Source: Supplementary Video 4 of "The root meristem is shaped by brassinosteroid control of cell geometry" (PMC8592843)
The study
The authors measure the 3D geometry of single cells in the root meristem of Arabidopsis thaliana seedlings with different levels of signalling by the plant hormone brassinosteroid, and model radial growth of the root.

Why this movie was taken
It shows the meristem part of a 3D time-lapse of epidermal cells in seven-day-old roots, imaged by confocal microscopy every 3 h. Three conditions are compared: bri1 (mutant lacking the brassinosteroid receptor, 10.5 h), WT (13 h) and WT+BL (given the hormone brassinolide, 12 h). The images are computer segmentations, not raw fluorescence; only the first and last time points were used, and frames between them are morphed by software. One part shows the meristems side by side, left to right bri1, WT, WT+BL, with many colours separating cells (scale bar 50 µm). Another shows single cells, bri1 green, WT orange, BL cyan, in a length/width view (left) and a depth/width view (right); scale bar 5 µm. There is no running clock; the printed hours differ between conditions.

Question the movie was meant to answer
How do the size and shape of meristematic epidermal cells change over these hours in each condition, and do the conditions differ?

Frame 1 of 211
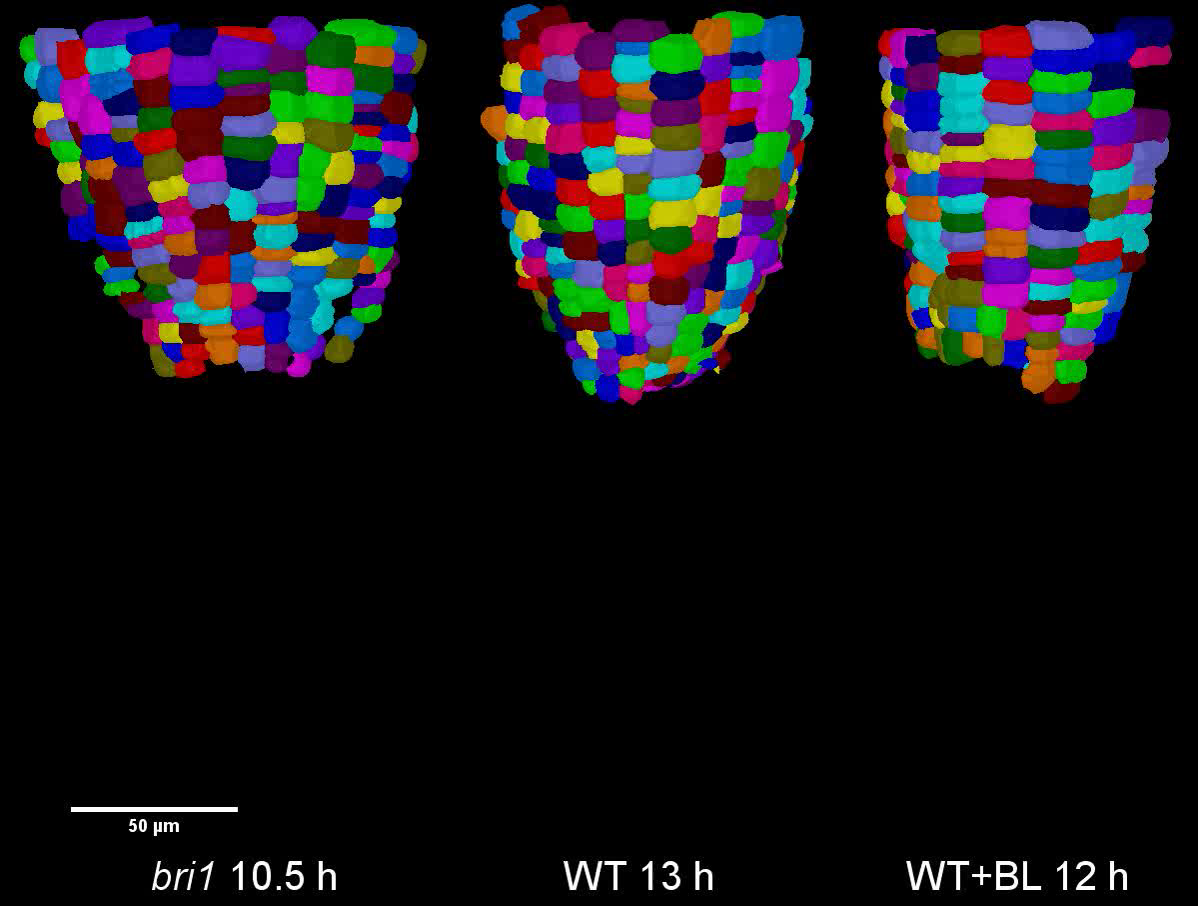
The root meristem's epidermis is a sleeve of cells in lengthwise files, each coloured block here usually being one segmented cell, although neighbours sometimes share a label colour. Near the narrow end, toward the root tip, young cells arise from stem cells. From other work, they grow mainly along the root and divide mostly with new walls laid across it, adding cells to each file and pushing older ones shootward until they elongate rapidly. Turgor drives growth, while wall properties determine how much each cell extends along the root, around it or in depth. Brassinosteroid binding to BRI1 at the plasma membrane activates proton pumps that acidify the wall before slower changes in gene expression (PMC9525061), and it also influences division. The comparison therefore spans lost reception (bri1), normal signalling (WT) and added hormone (WT+BL).

At the start, all three tissues are typical meristem: cells are short, many wider than long, and none shows the great elongation of the mature zone. The conditions already differ in radial form. The bri1 sleeve flares to roughly 120 µm, against about 100 µm in WT and 90 µm in WT+BL, although incomplete segmentation may affect these widths. Several WT+BL cells are broad, flat bricks, so a narrower root does not simply mean narrower cells; the treated face shows about eight files, against ten to twelve in the others. Depth is hidden in this view, and growth cannot yet be judged.

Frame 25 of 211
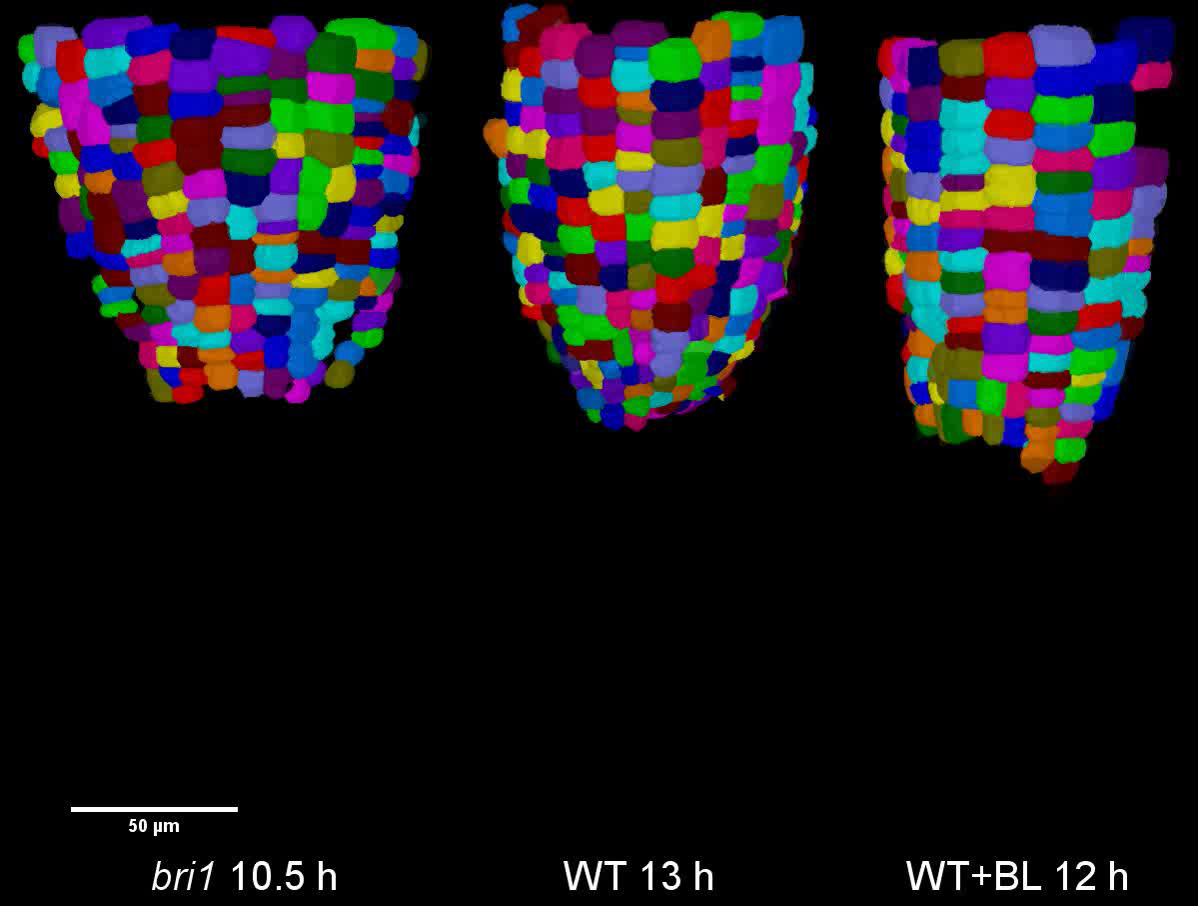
The meristem cells are now extending along the root axis, and extra hormone makes this much stronger. With the shootward edge nearly fixed, growth carries the tipward cells away: by about 24 µm in WT+BL, roughly a fifth of its starting length, against about 9 µm in WT and 7 µm in bri1. All three extend most in the shootward half, so hormone is amplifying a gradient that the meristem has anyway.

Each sleeve keeps nearly the same width, so turgor is being turned into length more than girth, probably because the side walls yield lengthwise. In WT+BL the extension is shared among many cells along the files, with about two-thirds of it in the shootward half, where flat cells become taller. Brassinolide is probably loosening walls through BRI1, bringing forward elongation that normally comes later.

Divisions cannot be timed here because labels are carried through. The smooth motion is interpolated, so it shows net growth rather than its true pace; depth remains hidden.

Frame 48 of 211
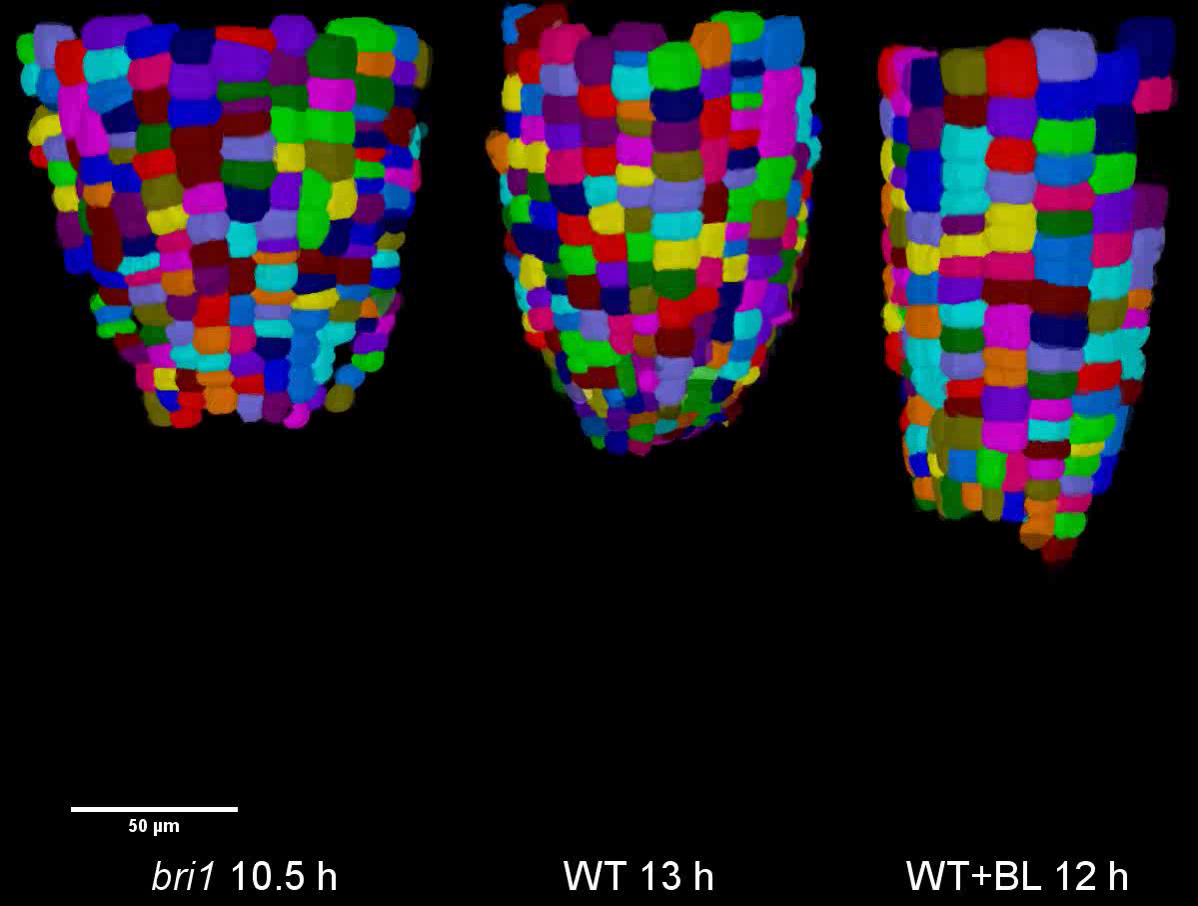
Brassinolide-treated cells keep lengthening along the root without visibly thickening it. Their tipward end has moved another 22 µm or so, against about 9 µm in WT and 7 µm in bri1, and all three sleeves hold almost the same width. Roughly the shootward half supplies about two-thirds of the new WT+BL length, where broad, flat cells become squarer; tipward cells extend less. The same share comes from the shootward half of WT and bri1, so this gradient belongs to the meristem itself. The hormone raises extension in both halves, which means that even cells near the tip respond.

Elongating without widening implies walls that yield more along the root than around it, probably because cellulose is mainly transverse (the usual arrangement in elongating cells, PMC3952479) and brassinolide loosens the wall between these hoops.

The bri1 cells have not stopped, although they now trail WT slightly. Basal meristem elongation therefore does not depend wholly on BRI1; residual growth may rely on related receptors or other inputs, such as auxin. Whether bri1's difference lies in width or depth is not shown here.

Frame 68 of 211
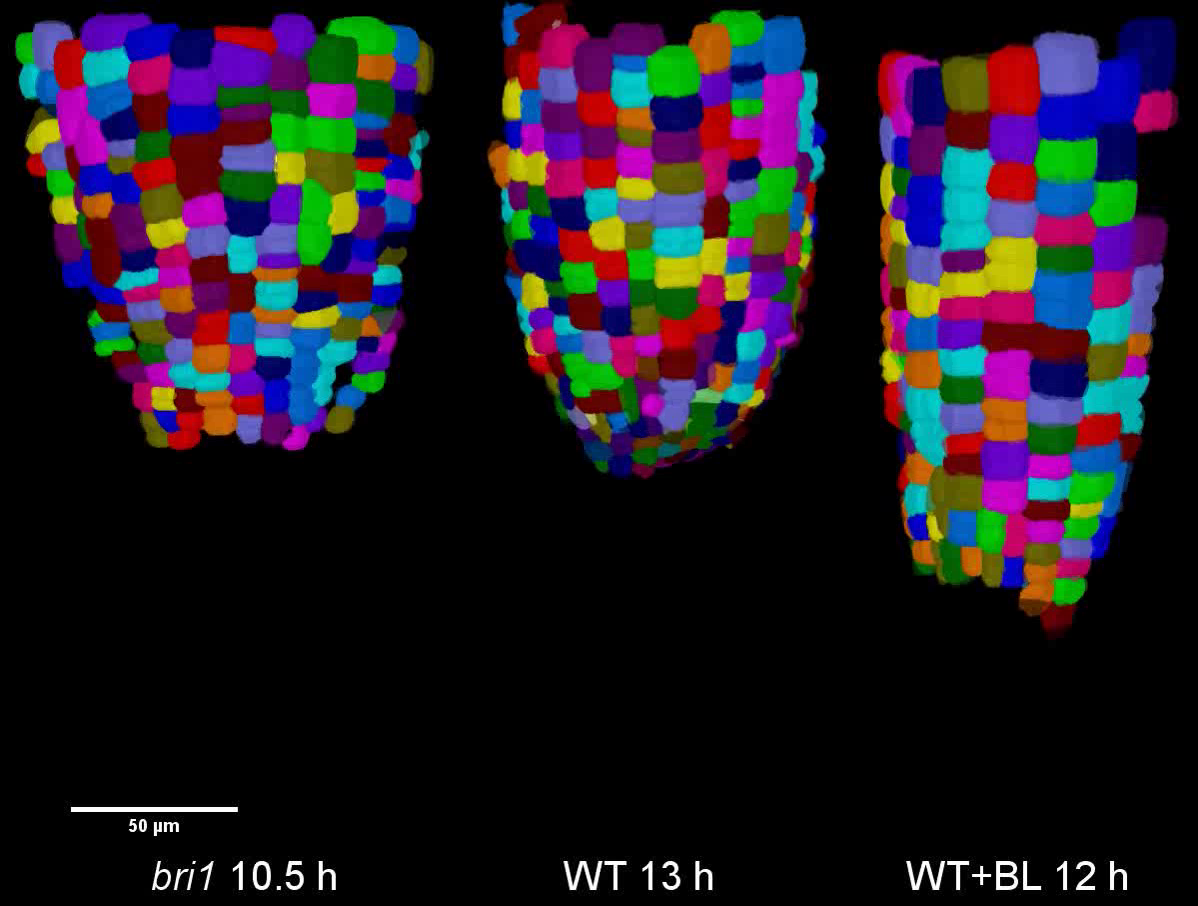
Brassinolide is still driving the strongest lengthwise growth. The WT+BL tipward end advances another 20 µm or so, against about 8 µm in WT and 6 µm in bri1. Since the start, the treated sleeve has lengthened by nearly 60%, WT by about 25% and bri1 by about 20%, yet all three keep almost the same width. The shootward half again supplies about two-thirds of the treated root's new length, while cells near the tip stay short.

Many WT+BL blocks carry faint transverse seams and scalloped edges. Some were already seamed at the start, so they are stacked neighbours that happen to share a label colour. Others were smooth then, and in these the seams are probably new cross-walls between sister cells that keep their mother's label. This qualifies my earlier reading of flat cells becoming squarer: part of that change may be a dividing lineage lengthening, with its individual cells remaining short. Growth and division may therefore be continuing together, since new cross-walls partition a cell without adding length.

The small gap between bri1 and WT, set against the large effect of added hormone, suggests that losing the receptor does not simply mirror adding hormone. Girth stability does not rule out changes in cell depth.

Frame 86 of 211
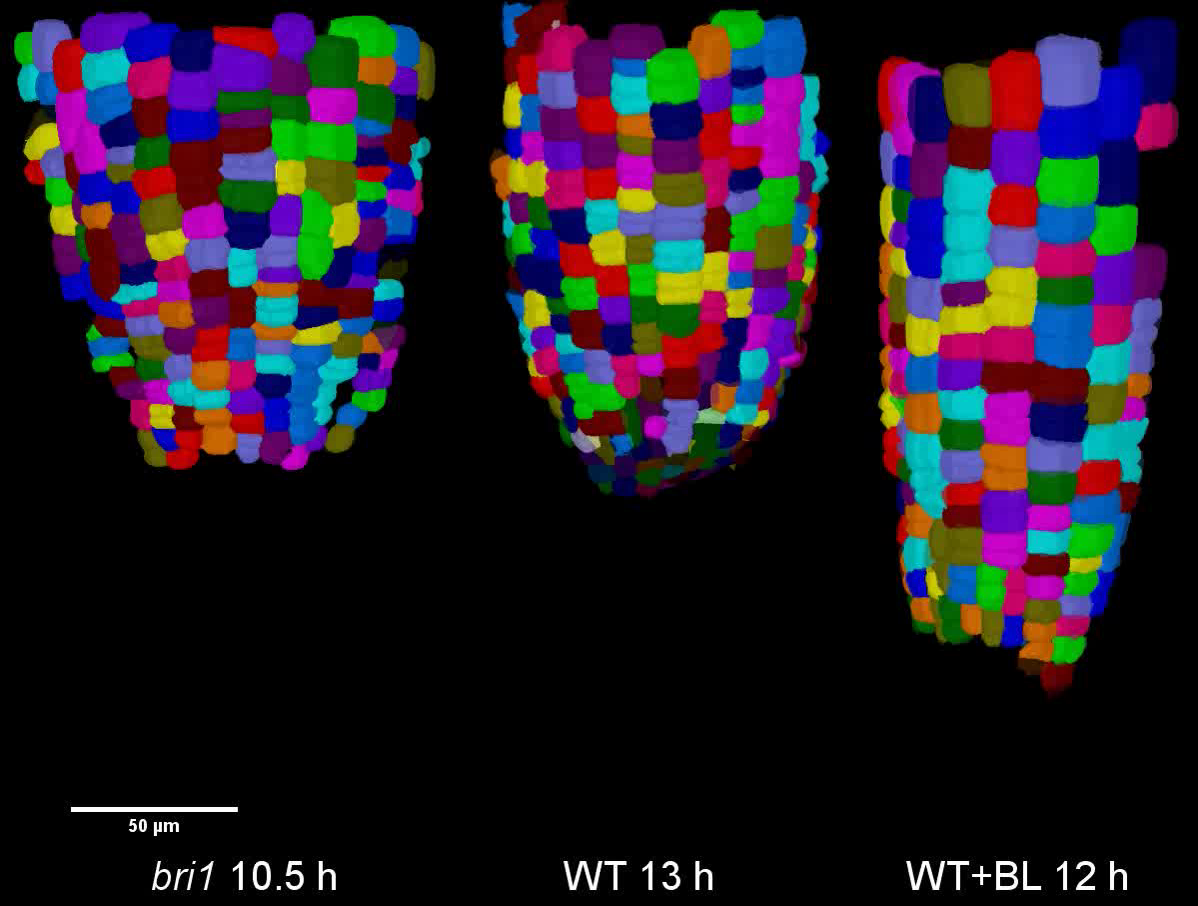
Brassinolide-treated cells keep elongating along the root. Their tipward end moves another 18 µm or so, against about 7 µm in WT and 6 µm in bri1, and the treated sleeve is now nearly three-quarters longer than at the start. The shootward half still supplies about two-thirds of the gain, and girth hardly changes, so wall yielding remains strongly lengthwise.

The most shootward treated cells show no clear internal seams, yet several are now longer than wide. Here individual cells are probably elongating, as my first reading proposed. Blocks nearer the tip that have gained seams are more likely dividing lineages whose members stay short. The hormone may therefore be enlarging cells as they leave the cycle while younger ones still divide.

New seams also cross some WT blocks and a smaller share of bri1 blocks, suggesting that division continues without BRI1. The fading of WT's tipmost cells reflects incomplete matching between the two time points rather than cell death. Their edge understates WT's advance, which is better read from cells that persist.

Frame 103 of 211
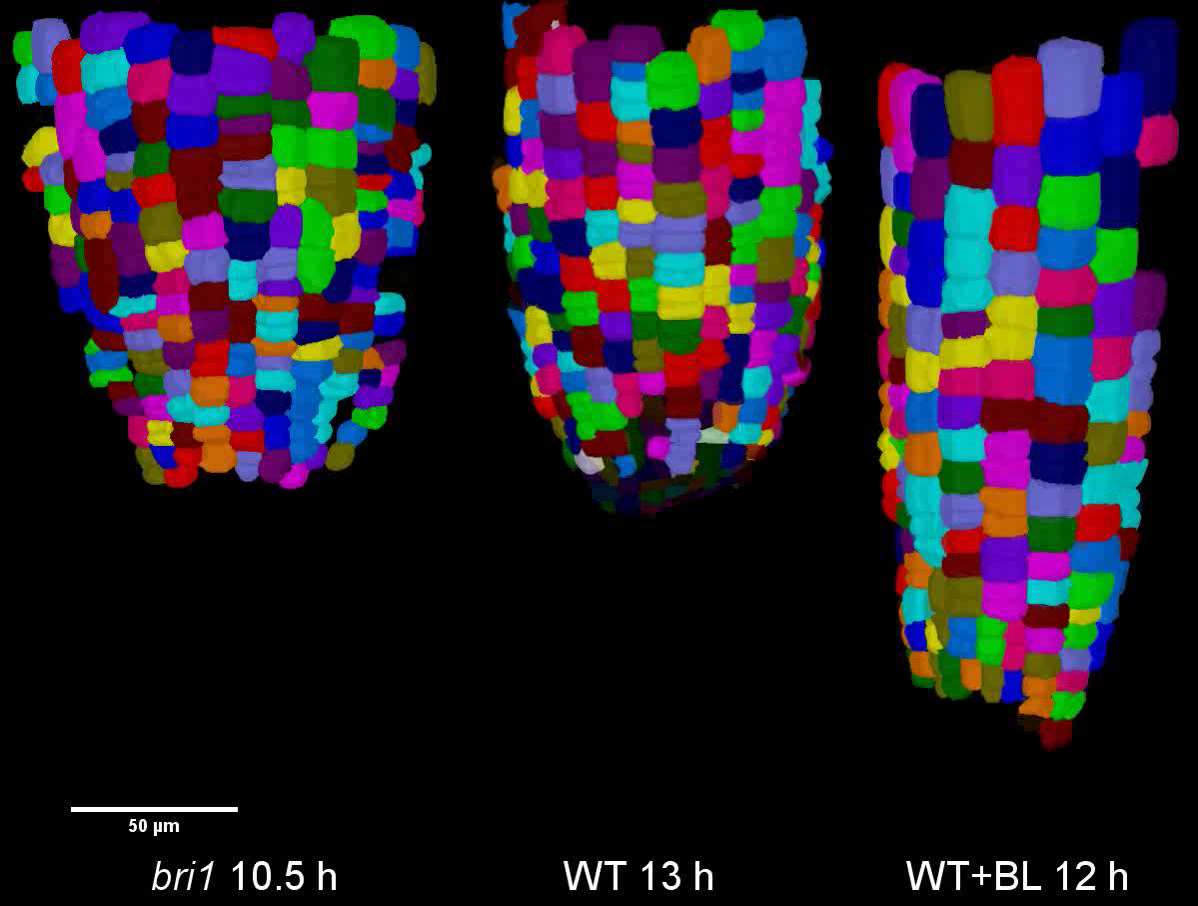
Brassinolide keeps driving growth almost purely along the root. The treated sleeve gains another 17 µm or so, against about 7 µm in WT and 5 µm in bri1, and is now about 1.9 times its starting length; WT is about 1.4 times and bri1 1.3 times theirs. About two-thirds of the new length again comes from the shootward half, where unseamed end cells lengthen by nearly a tenth without widening. This fits a loosened wall still restrained around the root.

The smaller gains in recent notes only reflect shorter frame intervals: extension per frame is constant, as interpolation would make it, so there is no evidence that the hormone response is fading. Frame for frame, treated tissue has stretched a little over twice as much as WT. Losing BRI1 has not visibly slowed the shootward half of this meristem, where bri1 matches WT, but its tipward half has stretched by only about 20%, against 30% in WT. Younger cells may therefore depend more on the receptor, though the two segmented pieces need not start at the same distance from the stem cells. BRI1's other effects may lie in radial cell shape, which this view cannot resolve.

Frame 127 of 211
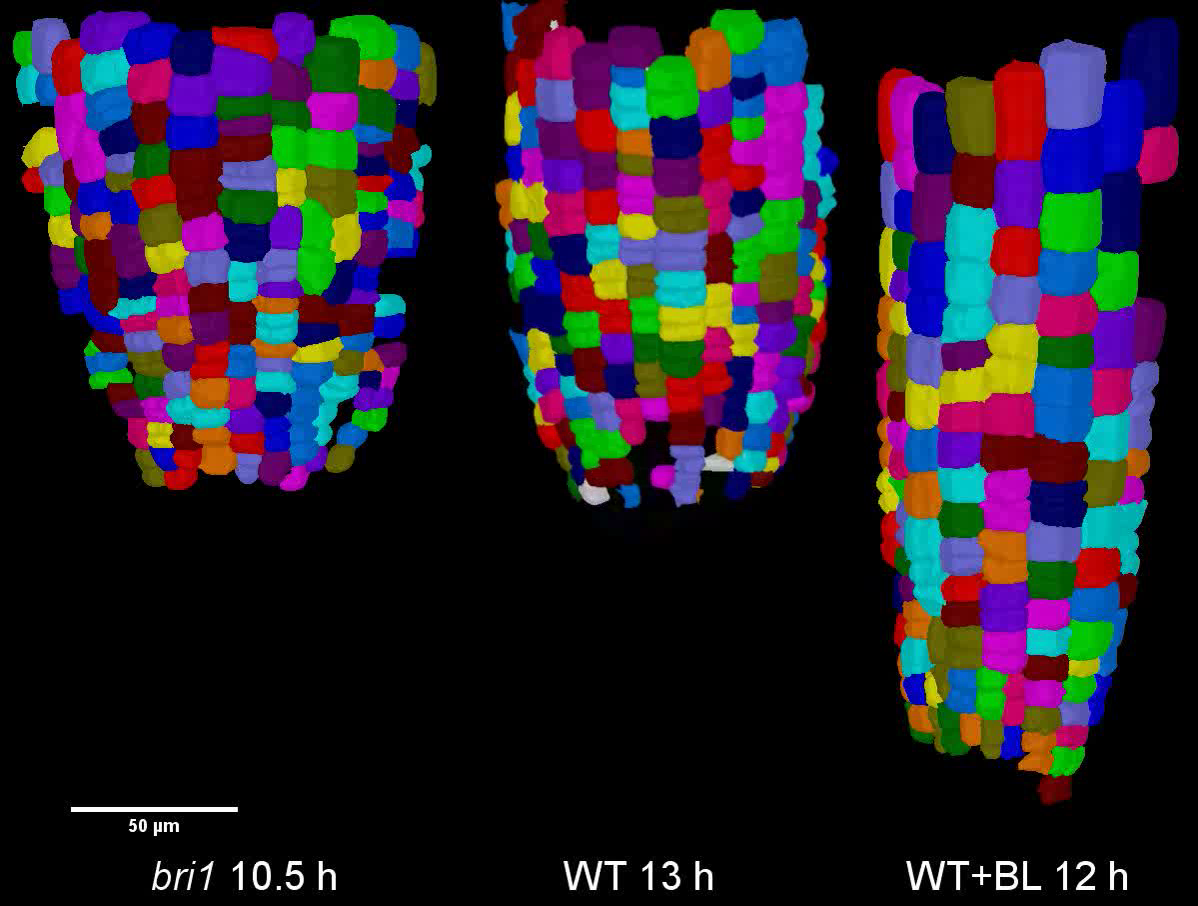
The conditions reach their last imaged states one after another: bri1 stops almost at once, treated tissue stops about three-quarters of the way through, and WT keeps lengthening to the end. That order matches 10.5, 12 and 13 h at ten frames per hour, so these halts mark the end of each recording, not growth arrest. The conditions therefore share one timescale, and their growth can be compared frame for frame.

Brassinolide-treated epidermis doubled its length in 12 h, moving its tipward end nearly 10 µm/h, against nearly 4 µm/h in WT and just over 3 µm/h in bri1. Its girth still hardly changes, so hormone probably sharpened lengthwise wall yielding. WT is now nearly half as long again as at the start, while bri1 ended a third longer. Over their first 10.5 h the gap is smaller, about 39% against 33%, so much basal elongation proceeds without BRI1 here. WT's tipmost cells drop out entirely, fitting unmatched labels; cell depth remains unseen.

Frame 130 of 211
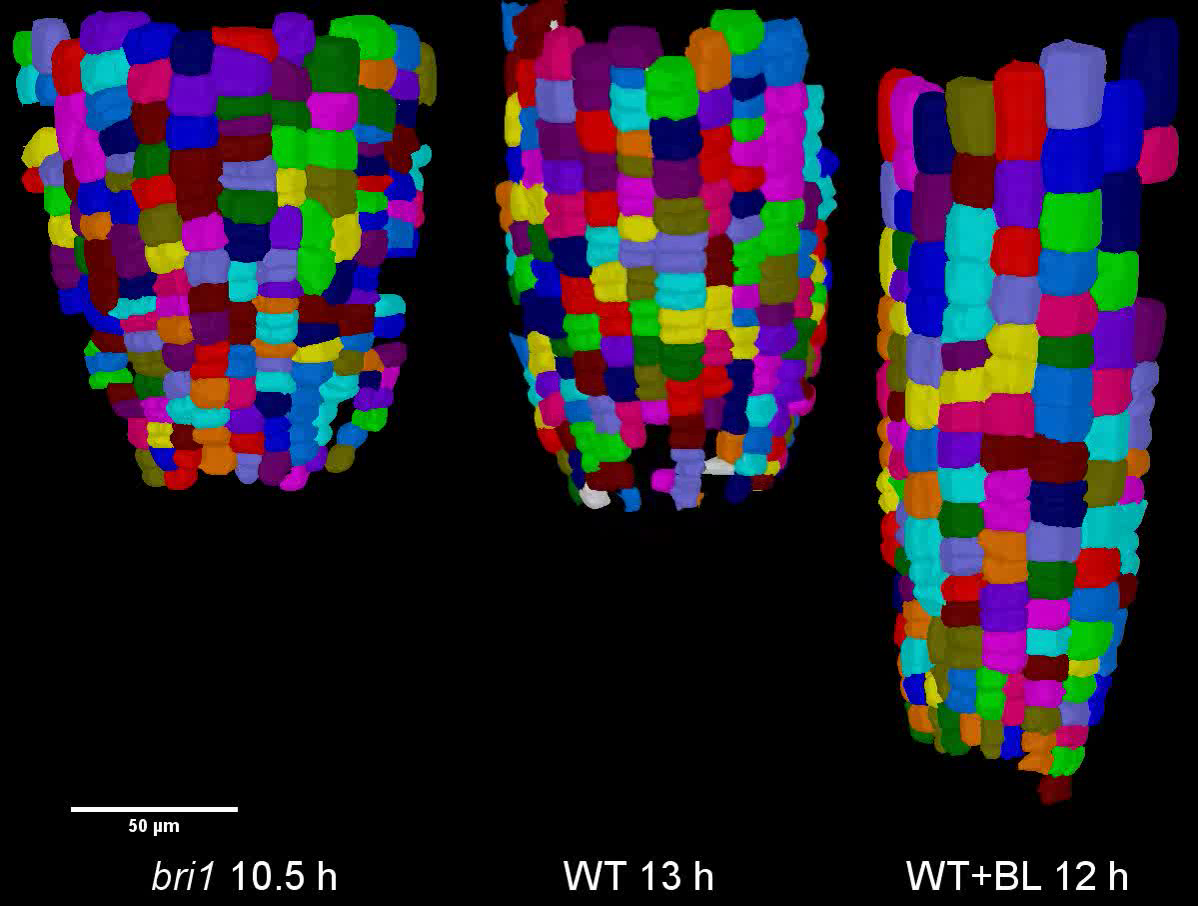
Little has changed: bri1 and brassinolide-treated cells hold their final states, and WT epidermis moves its tipward end only about another micrometre. That is what its earlier rate of nearly 4 µm/h predicts for these last three frames, supporting the shared timescale of about ten frames per hour.

The endpoint shows where the hormone acted most. Unseamed treated cells at the shootward end grew from about 8–10 µm to roughly 24–34 µm long and are 16–20 µm wide, whereas comparable WT cells mostly reach about 13–20 µm and bri1 cells 10–16 µm. Brassinolide therefore appears to have advanced elongation in cells nearing the end of the meristem. WT instead retains many seamed, scalloped blocks along its files, probably lineages that divided while growing only modestly.

The cells themselves widened only slightly, by about 6% in bri1, 4% in WT and 2% with hormone, so growth is most purely lengthwise where signalling is strongest.

The treated face shows about eight files, against ten to twelve in the others, supporting my first guess that its narrowness reflects fewer files rather than thinner cells. Depth remains untested.

